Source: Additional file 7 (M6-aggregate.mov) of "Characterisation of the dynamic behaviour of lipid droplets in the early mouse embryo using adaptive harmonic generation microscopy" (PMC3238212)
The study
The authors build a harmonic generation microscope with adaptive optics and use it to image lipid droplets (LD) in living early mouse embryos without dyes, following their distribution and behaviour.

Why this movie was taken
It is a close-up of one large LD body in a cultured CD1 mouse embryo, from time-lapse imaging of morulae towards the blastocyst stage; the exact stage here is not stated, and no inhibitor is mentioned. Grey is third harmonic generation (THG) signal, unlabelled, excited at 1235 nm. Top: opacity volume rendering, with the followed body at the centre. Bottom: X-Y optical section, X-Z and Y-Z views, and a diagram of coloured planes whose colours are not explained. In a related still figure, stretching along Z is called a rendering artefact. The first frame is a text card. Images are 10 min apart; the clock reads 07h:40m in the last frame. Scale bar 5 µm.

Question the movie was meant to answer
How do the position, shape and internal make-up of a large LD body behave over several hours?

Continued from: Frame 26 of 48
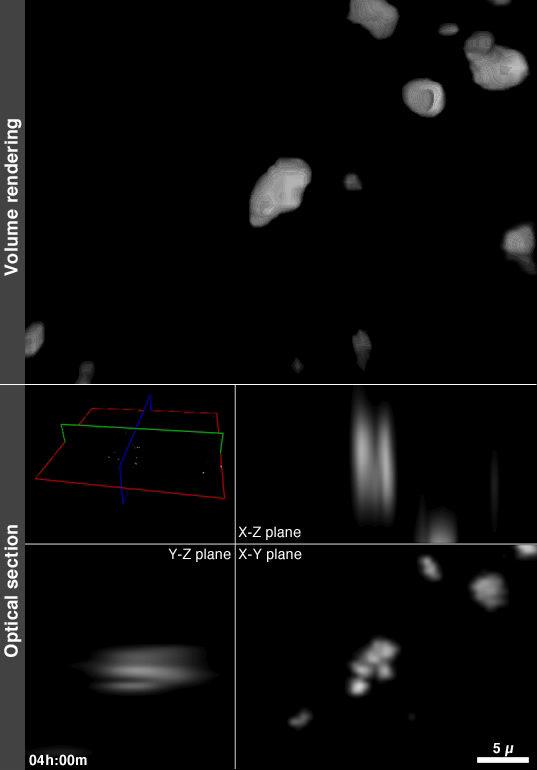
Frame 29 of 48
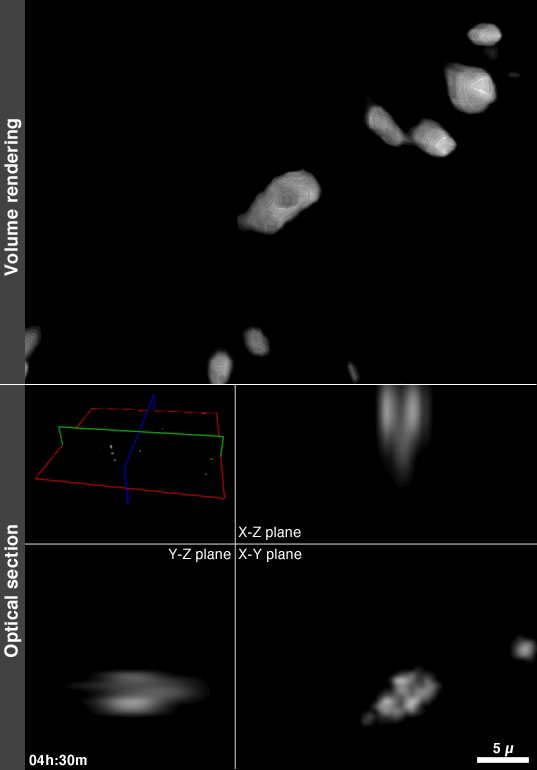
The followed cluster lengthens again without coming apart, as sliding but adhering droplets would allow. At 4h10m its grains ring a dark gap with one bright grain at the end; at 4h20m they form two lobes across a waist. By 4h30m they make a broader mesh about 7 to 8 µm long, with a small dim grain beyond one end. The ring is again gone within ten minutes, favouring a gap between droplets or a change of plane over one large drop. Y-Z shows the cluster ending well inside the imaged depth at both ends, so the waist is unlikely to be made by cut-off; X-Z, which displays less of the depth, clips it.

A small neighbouring body appears linked to the cluster by a faint rendered arm at 4h10m. Ten minutes later the cluster has a lobe there and a separate body lies beyond it. Docking, brief contact or overlap in depth all remain possible. At 4h30m a thin strand joins two neighbours, possibly small droplets bridging them or merged blur.

The cluster and one neighbour shift alike in the section, so that displacement is not evidence of independent transport.

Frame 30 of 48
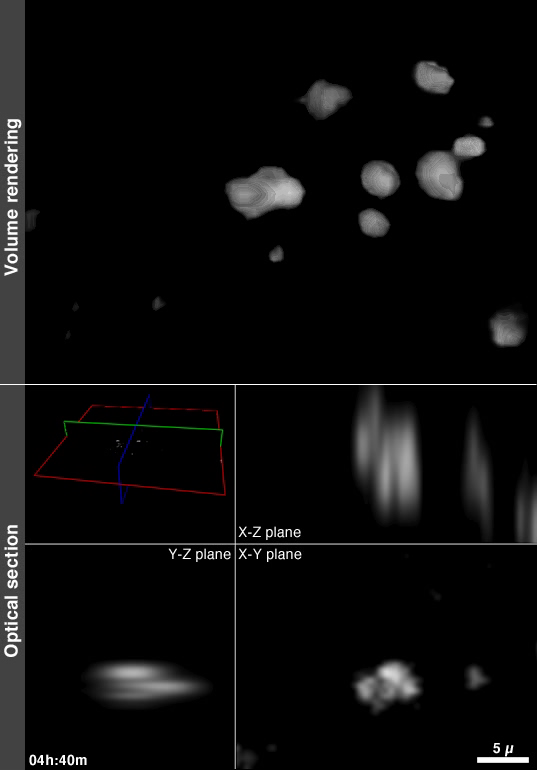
The followed cluster probably turned with its surroundings while some of its droplets repacked. Its long axis swings by about 20°, and the nearest neighbour in section, if matched correctly, swings around it by about 15° in the same sense; other bodies on that flank shift likewise. A small rotation of the cell or embryo would produce this, so the turn need not reflect transport of the cluster itself. Rotation alone does not explain the neighbours' closer spacing, and the match is uncertain.

The cluster's section becomes lumpier at about 6.5 by 4.5 µm, and the dim grain at its end is no longer set apart. In X-Z, one group of streaks is staggered in depth from the rest. Both before and after the turn, Y-Z shows the cluster lying inside the imaged depth, so its change of outline is not simply cut-off.

The neighbouring pair joined by a strand is no longer recognisable. Two round bodies there are clearly separate, so if they are the same pair, the link was temporary contact or blur.

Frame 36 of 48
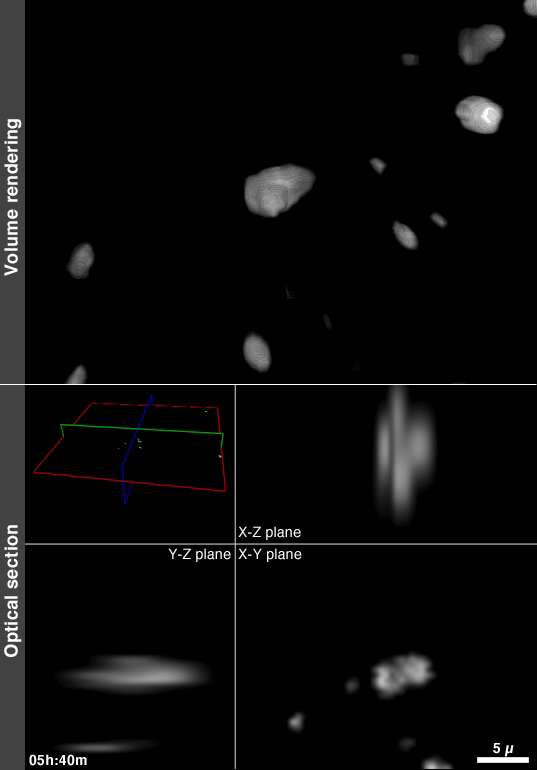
The droplets of the followed cluster hold on to each other even when the body is nearly drawn into two, the strongest test of its cohesion so far. By 5h00m it has swung roughly 30° and stretched into a rod. At 5h20m it is a dumbbell about 8 µm long, its section a chain of grains in two groups. It then folds into a bent, two-lobed form and is a compact wedge at 5h40m, still grainy. Droplets sliding while adhering would do this. Y-Z shows the cluster inside the imaged depth throughout this hour, so the waist is more likely to be real than made by cut-off.

The nearest large neighbour, if matched correctly, gains a tapered tail where a small body had lain beside it, then loses it ten minutes later, fitting brief contact or overlap in depth. Its gap from the cluster jumps from about 6 to 12 µm after 5h20m, just as the cluster refolds. Flow or cell deformation could cause both. A faint spot now lies about 1.5 µm from the cluster, but shedding is not shown.

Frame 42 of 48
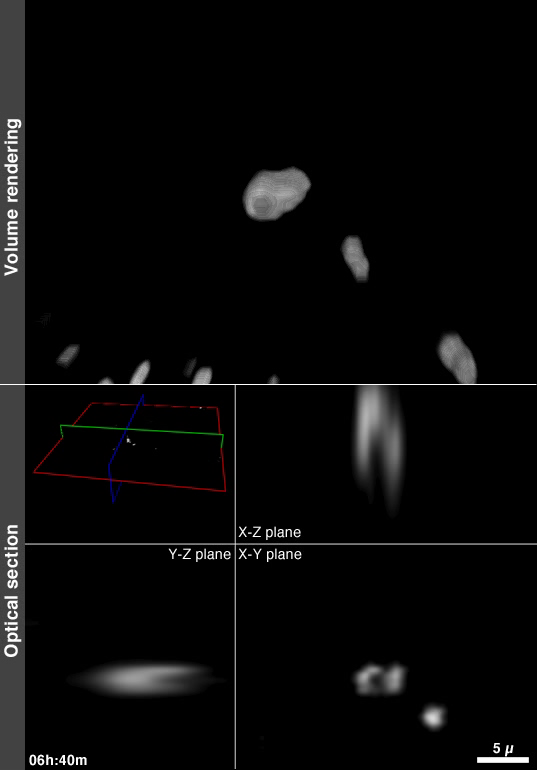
The followed cluster nearly splits a second time and recovers, as adhering droplets that can slide would allow. Between 5h50m and 6h10m its grains stay compact, opening around a dark gap at 6h00m. By 6h20m they form a dense group with a smaller knob, and at 6h30m two lobes meet across a waist. The grains blur together then, but separate grains around a dark pocket return by 6h40m as the rendered waist fills in, arguing against lasting fusion. At 6h30m Y-Z still shows the cluster inside the imaged depth, so cut-off probably did not make the waist; grains overlapping in depth could have made the blur.

A small droplet comes within about 1 µm at 6h10m, but a similar one is about 3 µm away when the knob appears on another side. Docking is therefore unsupported as the knob's source.

Large neighbours on one flank recede and leave the rendered field by 6h10m. Cluster travel, local flow or a depth change could explain this.

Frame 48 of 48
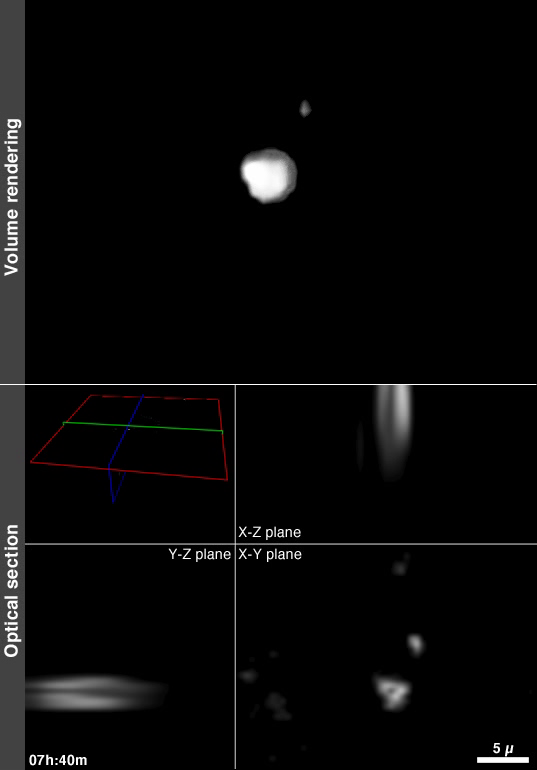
The followed cluster ends as a grainy body in one piece, with its droplets still free to repack. At 6h50m its grains ring a dark gap, at 7h00m they separate into uneven groups, and by 7h10m a small knob juts from the main group. A lobe then appears on a different side and is gone by 7h30m, when the ring returns, only to become a wedge of grains at 7h40m. A small neighbouring droplet was already separate while that lobe was attached, so it is probably not the shed lobe.

The cluster has also crossed most of the imaged depth since the start. From 7h10m its signal is cut off in both depth views at the face opposite the one it touched in the first three hours, so the bright, flat rendered surface is a cut face. Real travel, embryo movement and stage drift could each have carried it.

The final section is about 3.6 µm across, against 5 µm at 6h40m, but lipid loss is not shown: part of the cluster lies out of view, and its rendered outline, which includes material at all imaged depths, is only slightly smaller than at 6h40m. Another neighbour recedes from about 6 to 11 µm, centre to centre, by 7h00m without joining.

Overall, the movie supports lasting cohesion with internal rearrangement. It cannot prove unchanged droplet membership, nor identify what moves the cluster.

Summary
The embryo stores fat in droplets, many apparently gathered into clusters. Coated monolayers probably keep their lipid cores apart, while an unseen tether or attraction holds the cluster together. The followed body behaves this way from 0h00m to 7h40m: it stays in one piece while its grains rearrange between most ten-minute images.

It rounds up by 0h30m, becomes a ring of grains at 0h50m, and spreads to nearly 9 µm in section at 2h20m and 3h20m. It draws into a dumbbell at 5h20m and again at 6h30m, recovering both times, and ends as a grainy wedge. Third harmonic signal marks optical boundaries, so grains may be droplets or contacts between them.

The cluster also crosses most of the imaged depth. It touches one depth face for nearly all of the first three hours, lies inside the volume from 3h00m to 7h00m, and is cut off by the opposite face from 7h10m. Neighbouring bodies also reshape and shift relative to it, some passing within about 2 to 3 µm without joining. Motors, cytoplasmic flow, cell deformation, embryo movement and stage drift all remain possible drivers. The authors' companion movie captions report that droplets still move and aggregate in nocodazole or cytochalasin D, so neither microtubules nor actin seems indispensable for droplet movement in general.

The smaller final section does not show lipid loss: the rendered outline, which includes material at all imaged depths, covers about 17 µm² at the start and about 15 to 18 µm² at the end.

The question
The movie answers the question partly. Shape and cohesion are clearest: the body stays whole for 7h40m while changing outline (frames 5, 17, 22, 34, 41 and 48), and its recovery from near-splitting (frames 34–36 and 41–42) is the strongest evidence, because the body then lies inside the imaged depth and its waist is unlikely to be made by cut-off. Internal rearrangement is well supported by changing grain patterns (frames 7–8, 13–14 and 26), although tilt and depth contribute and individual droplets cannot be tracked. Constant membership is not shown: docking is plausible at frame 15, where the rendered outline grows by about a third, and shedding at frames 23–24, with the outline back near its early size by about 5h20m. Turning of the cluster could also change that outline. Position can be followed only within the imaged volume. The depth views and the diagram's planes show the body shifting in depth (frames 19–20 and 44–45) and sideways (frames 20–33), and neighbours shift relative to it (frames 13–14). With no fixed landmark in the embryo, its own transport cannot be separated from embryo or stage movement.

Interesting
1. A dark gap ringed by grains appears repeatedly (0h50m, 1h50m, 4h10m, 6h00m, 6h50m and 7h30m). It could be cytoplasm or an organelle trapped among droplets. I am fairly sure of the pattern, but unsure of its cause. Faster imaging with lipid, mitochondrial or endoplasmic reticulum markers, followed by electron microscopy, would test this.

2. Close neighbours often separate: a large body lies about 2 to 3 µm away at 2h30m, then recedes to about 5 µm. Proximity alone may not cause clustering, so membranes or specific tethers may matter. In cultured cells perilipin-1 gathers droplets into clusters that can later disperse into single droplets, whereas perilipin-2 and perilipin-3 do not (PMC3692517); whether any perilipin acts here is unknown. I am moderately sure of the pattern, since depth hides contacts. A plasma membrane label would show whether the bodies share a cell, and removing candidate tethers would test adhesion.

3. The rendered field falls from about fourteen bodies at 0h40m to two at 7h40m. Fat may be redistributing, or the cluster may have moved away from its neighbours, or they may have left the imaged depth as the cluster itself reached its far face. I favour movement over loss but am unsure, because bodies outside the imaged depth are missed. Whole-embryo imaging with nuclear and membrane markers, with and without cytoskeletal inhibitors, would distinguish these.

